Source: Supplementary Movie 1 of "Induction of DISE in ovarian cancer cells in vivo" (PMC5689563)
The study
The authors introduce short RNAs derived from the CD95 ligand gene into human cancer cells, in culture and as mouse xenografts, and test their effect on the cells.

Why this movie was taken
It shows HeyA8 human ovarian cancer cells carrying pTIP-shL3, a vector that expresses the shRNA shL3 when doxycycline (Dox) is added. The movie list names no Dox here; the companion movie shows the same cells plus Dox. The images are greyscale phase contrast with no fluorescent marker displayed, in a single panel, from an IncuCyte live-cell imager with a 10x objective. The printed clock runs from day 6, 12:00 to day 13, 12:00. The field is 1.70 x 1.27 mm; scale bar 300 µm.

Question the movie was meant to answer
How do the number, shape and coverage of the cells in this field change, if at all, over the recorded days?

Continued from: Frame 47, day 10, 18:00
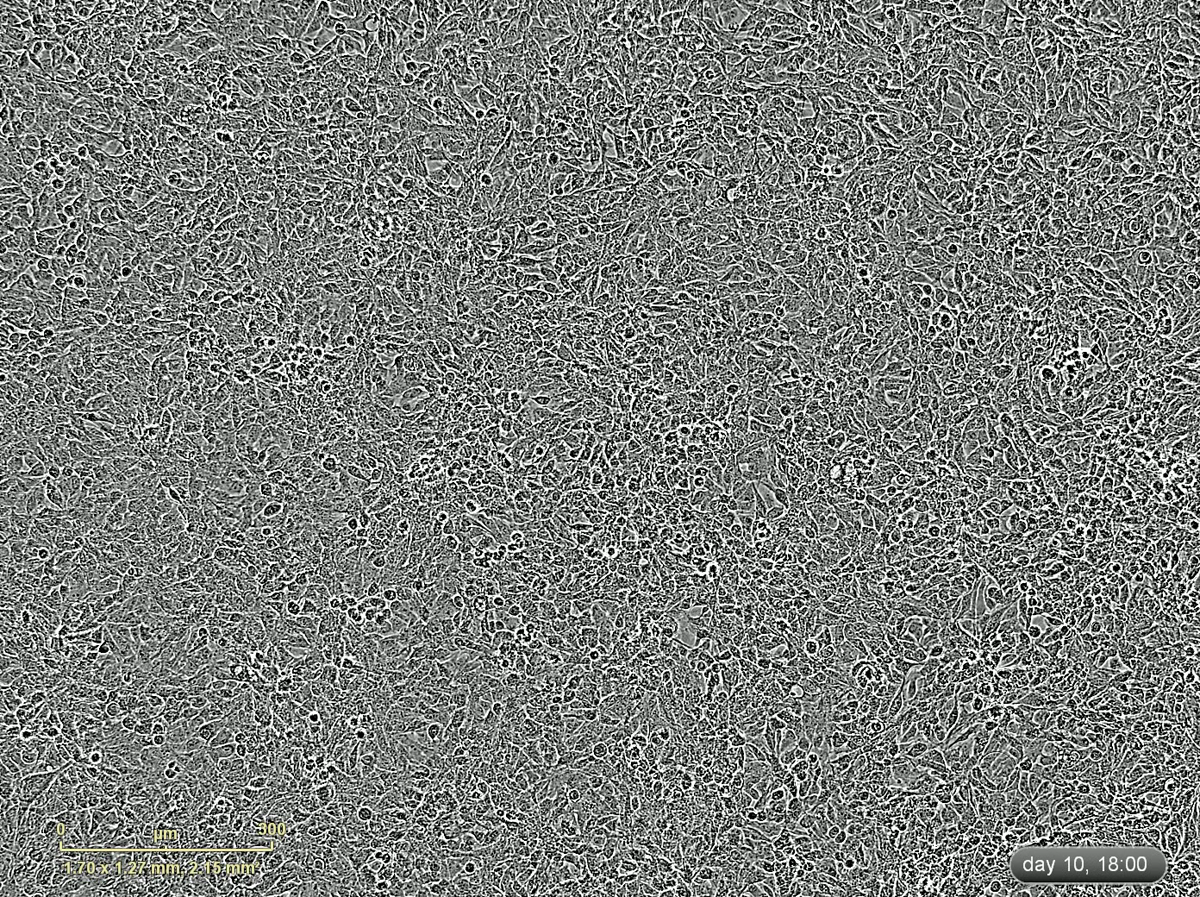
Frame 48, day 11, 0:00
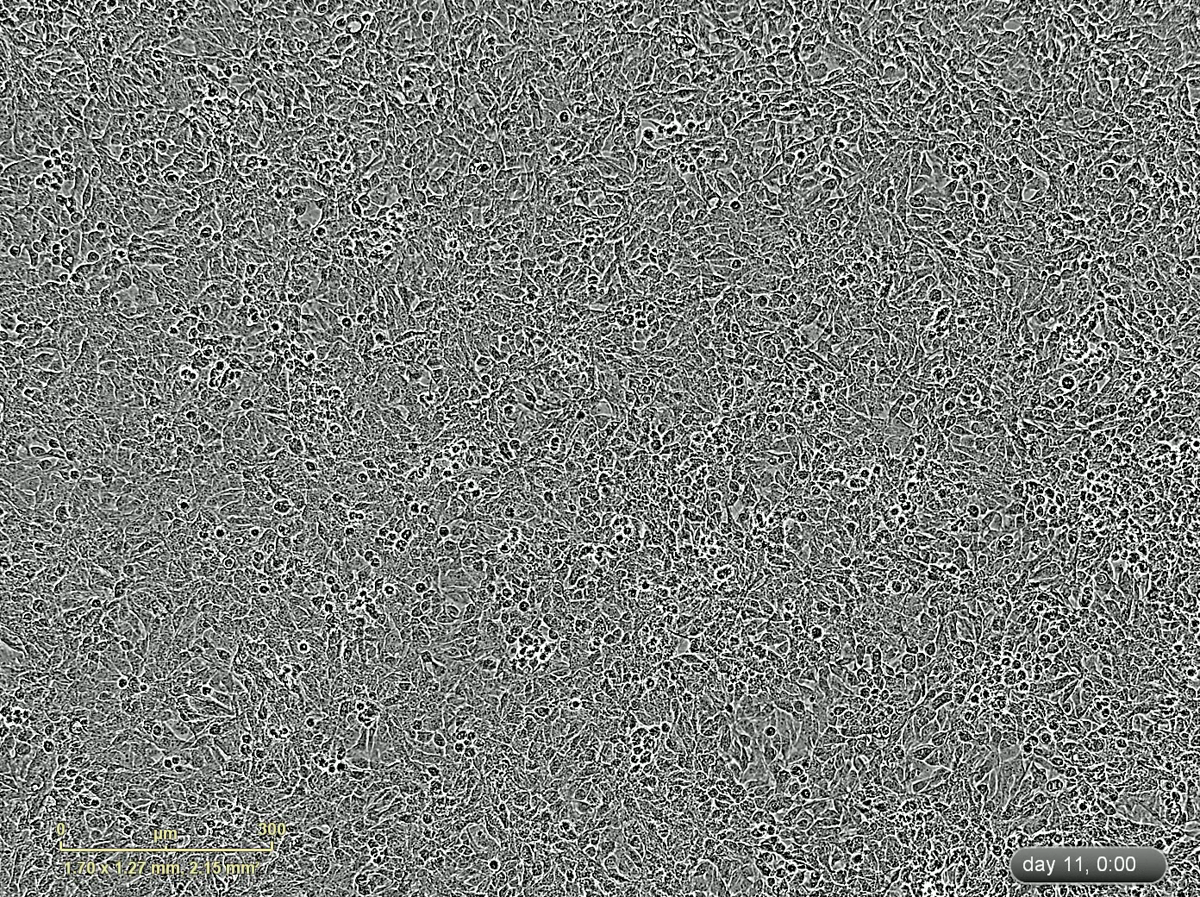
More HeyA8 cells are now rounding up in or on the crowded sheet, continuing the trend of the last interval. Small, dark, rounded cells increase across most of the layer, including the upper left and centre, while the broadest cobbled groups, which replace much of the spindle texture, lie toward the right side and lower right. Overcrowding probably squeezes cells upward and weakens their grip, or living cells may be piling into a second layer; spent medium may be killing some. A wave of mitosis is less likely because many sit in multicellular clumps rather than pairs, though a focus difference could exaggerate the rise. The layer underneath remains continuous, with no net loss visible.

The compact remnant of the vacuolated cell no longer shows its bright bodies, so it has probably broken up or detached. A smooth refractile sphere, probably the same one, is still there about 30 µm from its last place. It has now stayed round for more than two days without dividing, breaking up or respreading, which fits a cell that is arrested or dead rather than normal mitosis. The established gap, if correctly matched, is now only a small angular opening. Below it, a new pale patch contains broad, thin cells with rounded cells among them, so local thinning continues to shift around the sheet.

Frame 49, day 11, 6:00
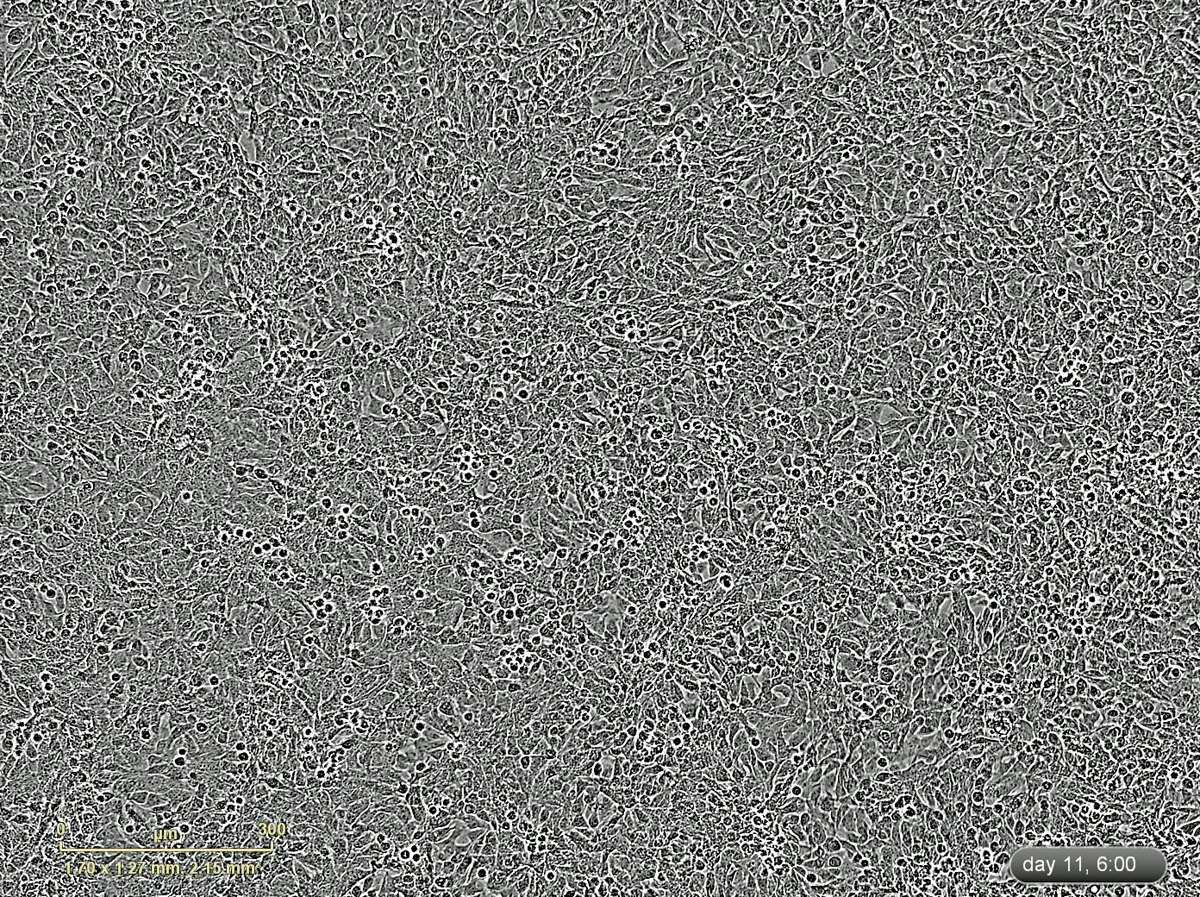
The HeyA8 sheet stays confluent, but it is sorting more clearly into crowded, rounded groups and stretches of thin, spread cells. Several clumps of rounded cells in the left and central parts of the layer keep nearly the same positions for six hours, much longer than a normal mitosis. This strengthens the view that many are crowded-out, weakly attached or dying cells, although division may account for some scattered ones.

Toward the lower right, the single pale patch has been joined by several others where broad cells with thin margins lie beside fanned spindles. As neighbours round up or contract, the remaining cells are probably stretched to keep the plastic covered. Cobbled areas persist at the right edge, so the rounding there has not reversed. A large round cell packed with vesicles now stands out in the lower right, suggesting another stressed or dying cell. The old small gap can no longer be matched confidently, and no general cell loss is visible.

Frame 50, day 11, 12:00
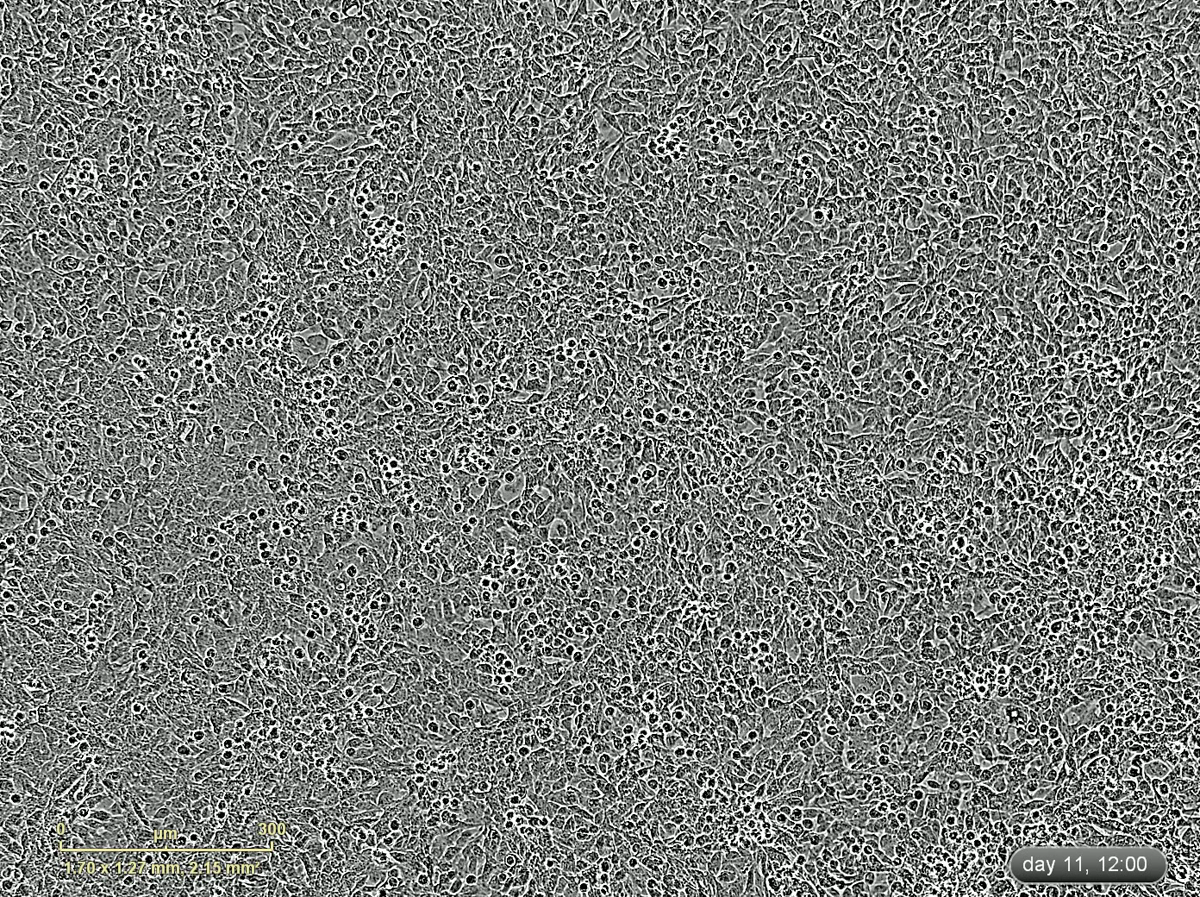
More HeyA8 cells are rounding up in and on the crowded sheet, most obviously through the centre, lower centre and right side, where scattered cells and small groups have become chains and broader clusters; the far lower left changes much less. A few groups in the upper left and upper centre seem to hold their places for another six hours, which fits crowded-out or failing cells, or cells settled on top of the layer, better than mitosis. Crowding and probably spent medium are still the likeliest causes. Single rounded cells could still be dividing.

In the lower right, the thin, fanned cells largely give way to compact polygonal and rounded ones, leaving smaller pale patches. The separation into stretched and crowded zones noted earlier was therefore not lasting; neighbours probably moved in or the thin cells contracted.

The vesicle-packed cell there is no longer recognisable. Beside what looks like the same rounded cluster lies a small, dark clump with a bright centre, probably its collapsed remains, echoing the earlier vacuolated cell. The layer remains confluent, without obvious net loss.

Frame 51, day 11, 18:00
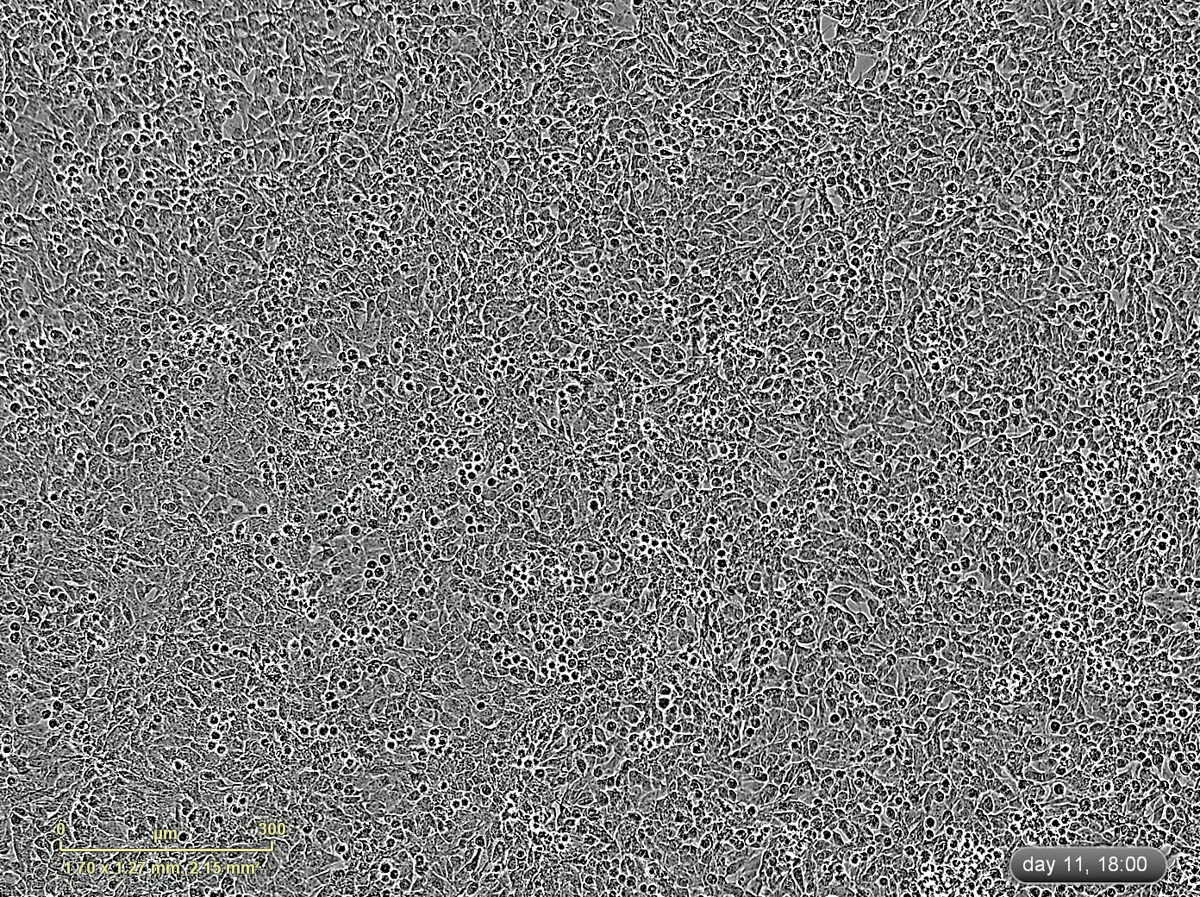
The HeyA8 layer is still shedding its smooth spindle texture as more cells round up, and the change has spread. Rounded cells now crowd the upper left, where they had been scattered, and thicken through the centre-right, while the lower left shows no clear further rise. Clusters in the left and central layer again seem to hold their places, so at least these are probably crowded-out or failing cells rather than dividing ones.

The sheet also shows more small, smooth, sharp-edged openings, notably near the top right and upper left. One in the lower right looks larger, bordered by taut, elongated cells. Neighbours are probably contracting or losing grip faster than others can spread into the space, though very thin cells could still cover some of it. Such spaces have closed before, so this is not yet breakdown.

The bright-centred clump is no longer evident, perhaps broken up or detached. Coverage remains nearly complete, with no obvious net loss.

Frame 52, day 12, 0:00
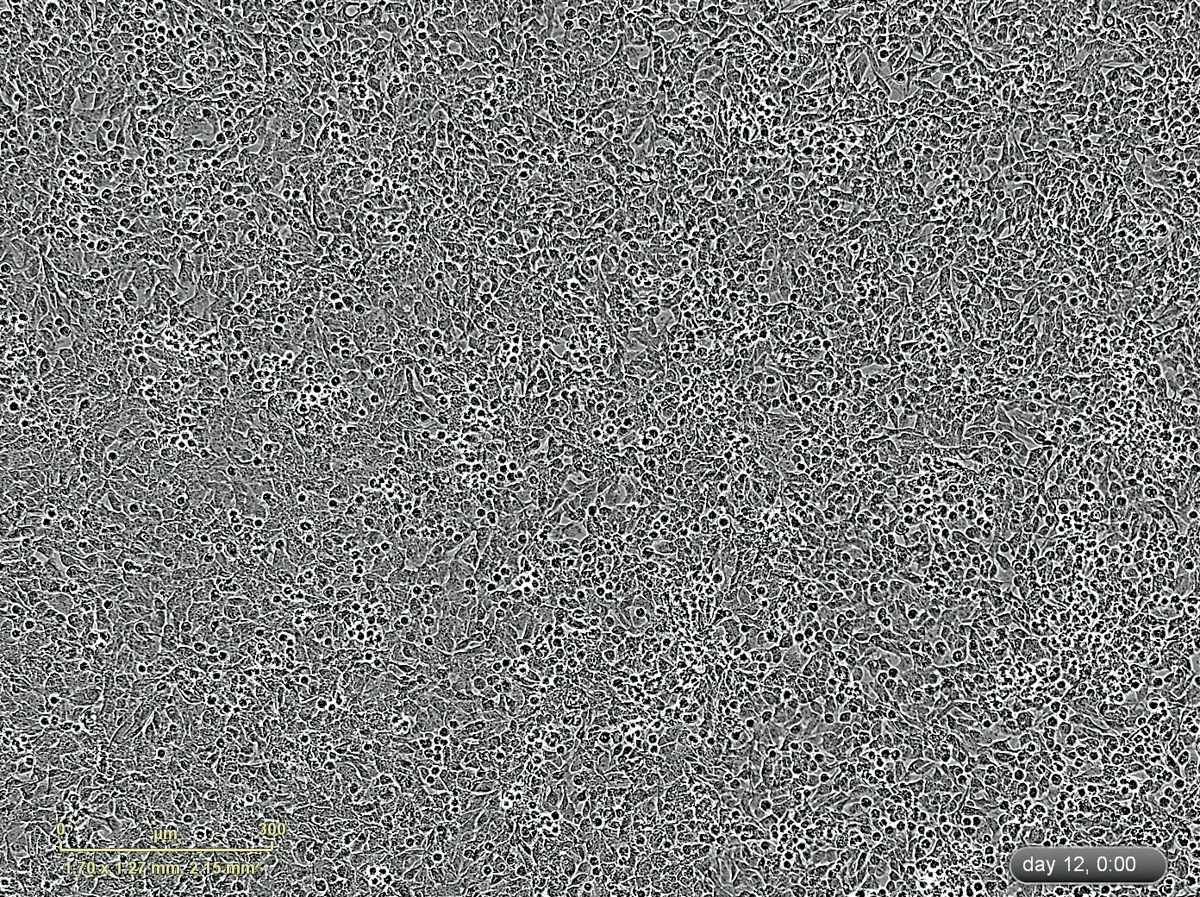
The HeyA8 sheet keeps roughening, although rounding has slowed: rounded cells rise only slightly overall, and much of the change is redistribution. The newest groups sit in the upper centre-right and across the lower right, where spindle texture remained six hours ago. Several clusters in the left and central layer stay close to their earlier places. However, the neat group of round cells just below centre has largely dispersed, so clusters are not all fixed: their members may drift, detach or, in some cases, respread.

The openings are turning over too. The larger lower-right space with taut borders is no longer evident and the top-right one looks reduced, while new small angular spaces and thin, stretched cells appear right of centre and near the middle of the field. Neighbours probably still move in to cover lost ground even as others contract or let go, so repair roughly balances failure. Crowding and probably exhausted medium remain the likeliest drivers. Coverage stays nearly complete, and any change in total cell number is too small to judge.

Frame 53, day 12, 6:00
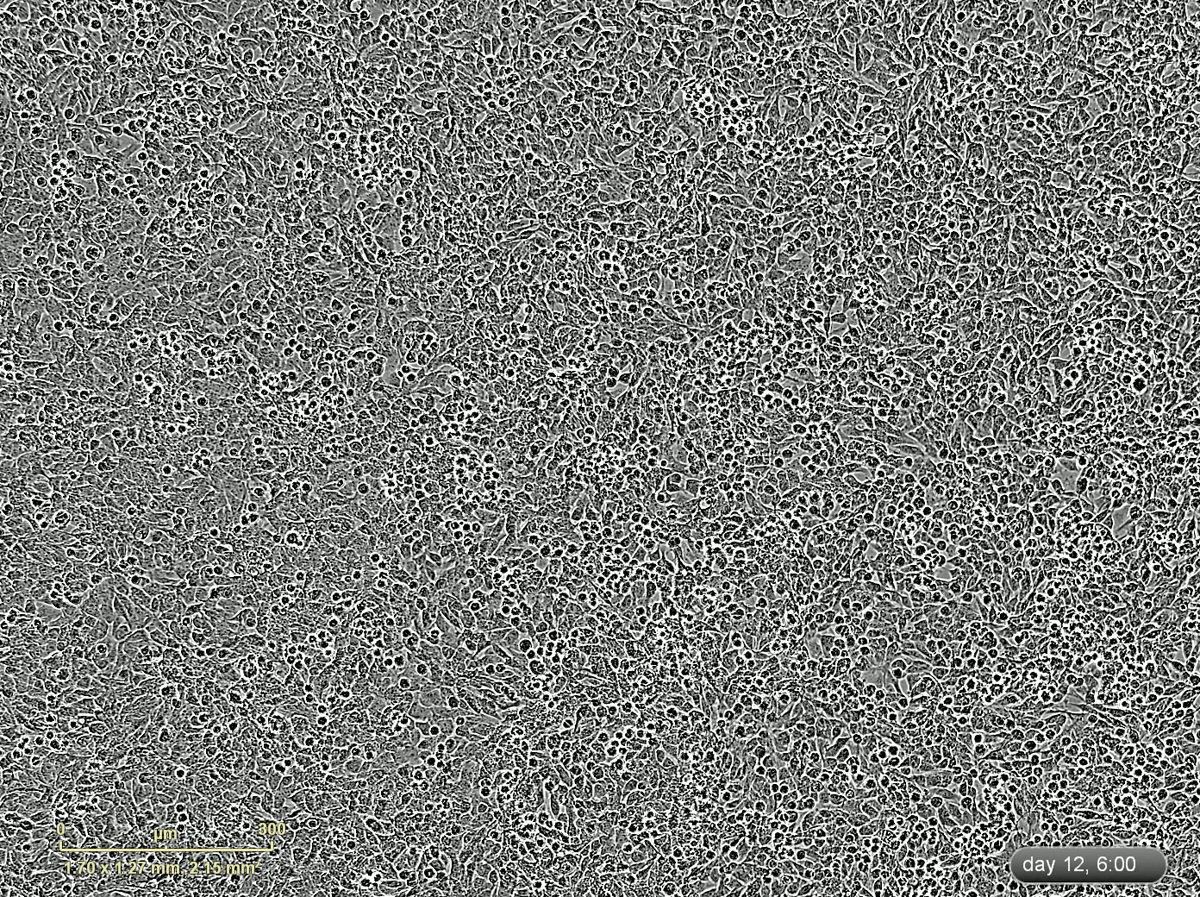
The HeyA8 layer is still close to balance between cells letting go and neighbours covering for them, but the lower right now looks more strained. Several smooth, sharp-edged spaces, the clearest roughly 30–45 µm across, have appeared there between tightly rounded groups. Their concave, taut borders suggest that surrounding cells are contracting and pulling apart, although very thin cells may still cover some of the plastic. Thin, spread cells and short fans lie beside these spaces, probably stretched by the same pull.

Rounded cells increase again, mainly right of centre, and remain abundant through the centre and lower right. Some clusters, including one in the upper centre and others left of centre, appear to stay near their earlier positions, again fitting crowded-out or failing cells better than mitosis. The left side keeps more of its continuous, flattened texture, so the change is patchy. Crowding and probably spent medium remain likely causes. Coverage is nearly complete, without a clear net loss of cells.

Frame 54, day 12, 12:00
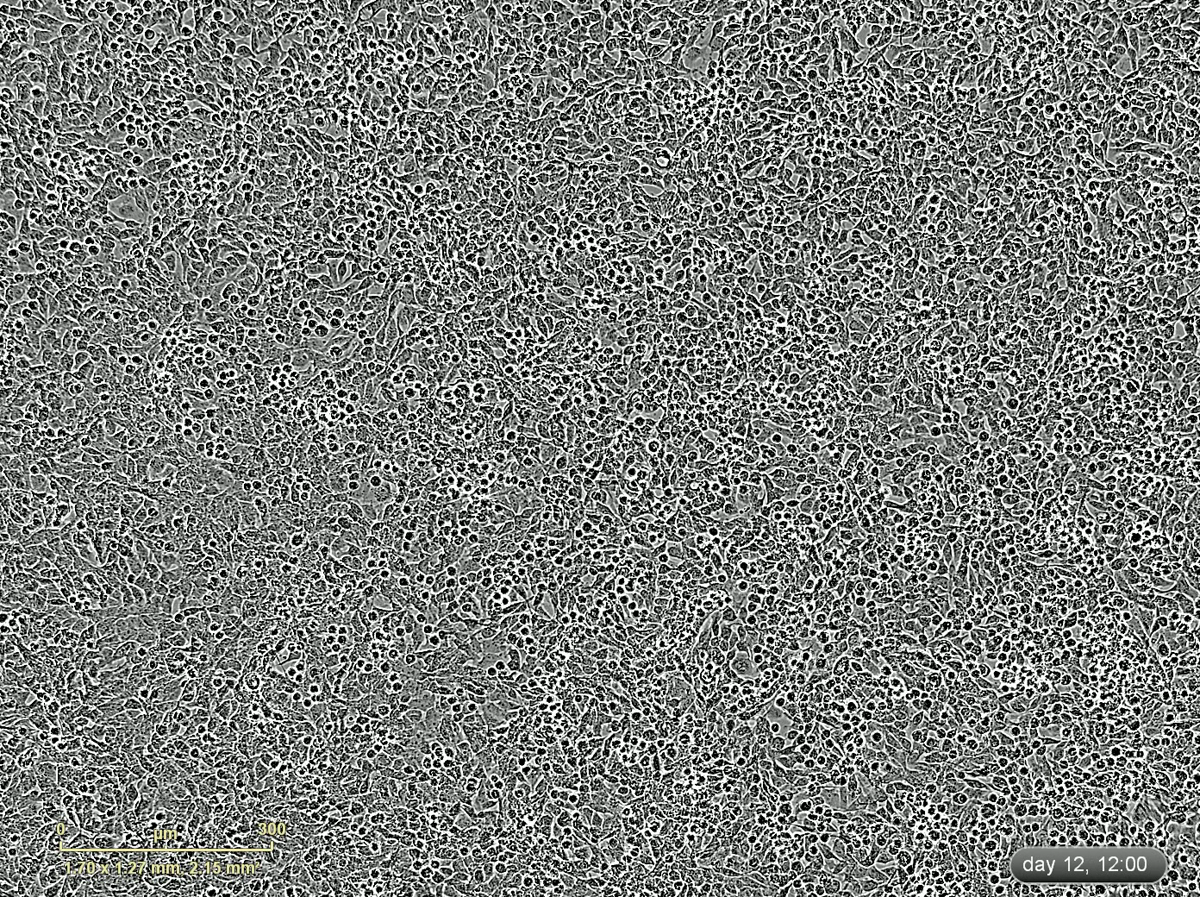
The HeyA8 sheet is still covering most of the spaces it opens, so the strain in the lower right has not become a breakdown. The two clearest spaces there are no longer evident; elongated, fanned cells now lie around the place of one, so neighbours have probably spread or been drawn across it. Smaller spaces have appeared elsewhere, including further left in the same region, where one pale patch holds a broad cell with a visible nucleus. That supports the view that some of these patches are very thin cells rather than bare plastic.

Rounding meanwhile rises by about a fifth and shifts upward in the field: it thickens most across the upper centre and also in the upper left and left of centre, eroding the flatter texture that side had kept, while the lower left barely changes. Clusters left of centre roughly hold their places, fitting crowded-out or failing cells, or cells resting on the layer, whereas the compact upper-centre group has loosened, perhaps through detachment or drift. Crowding and probably spent medium still fit best. Coverage stays nearly complete, with no clear net loss.

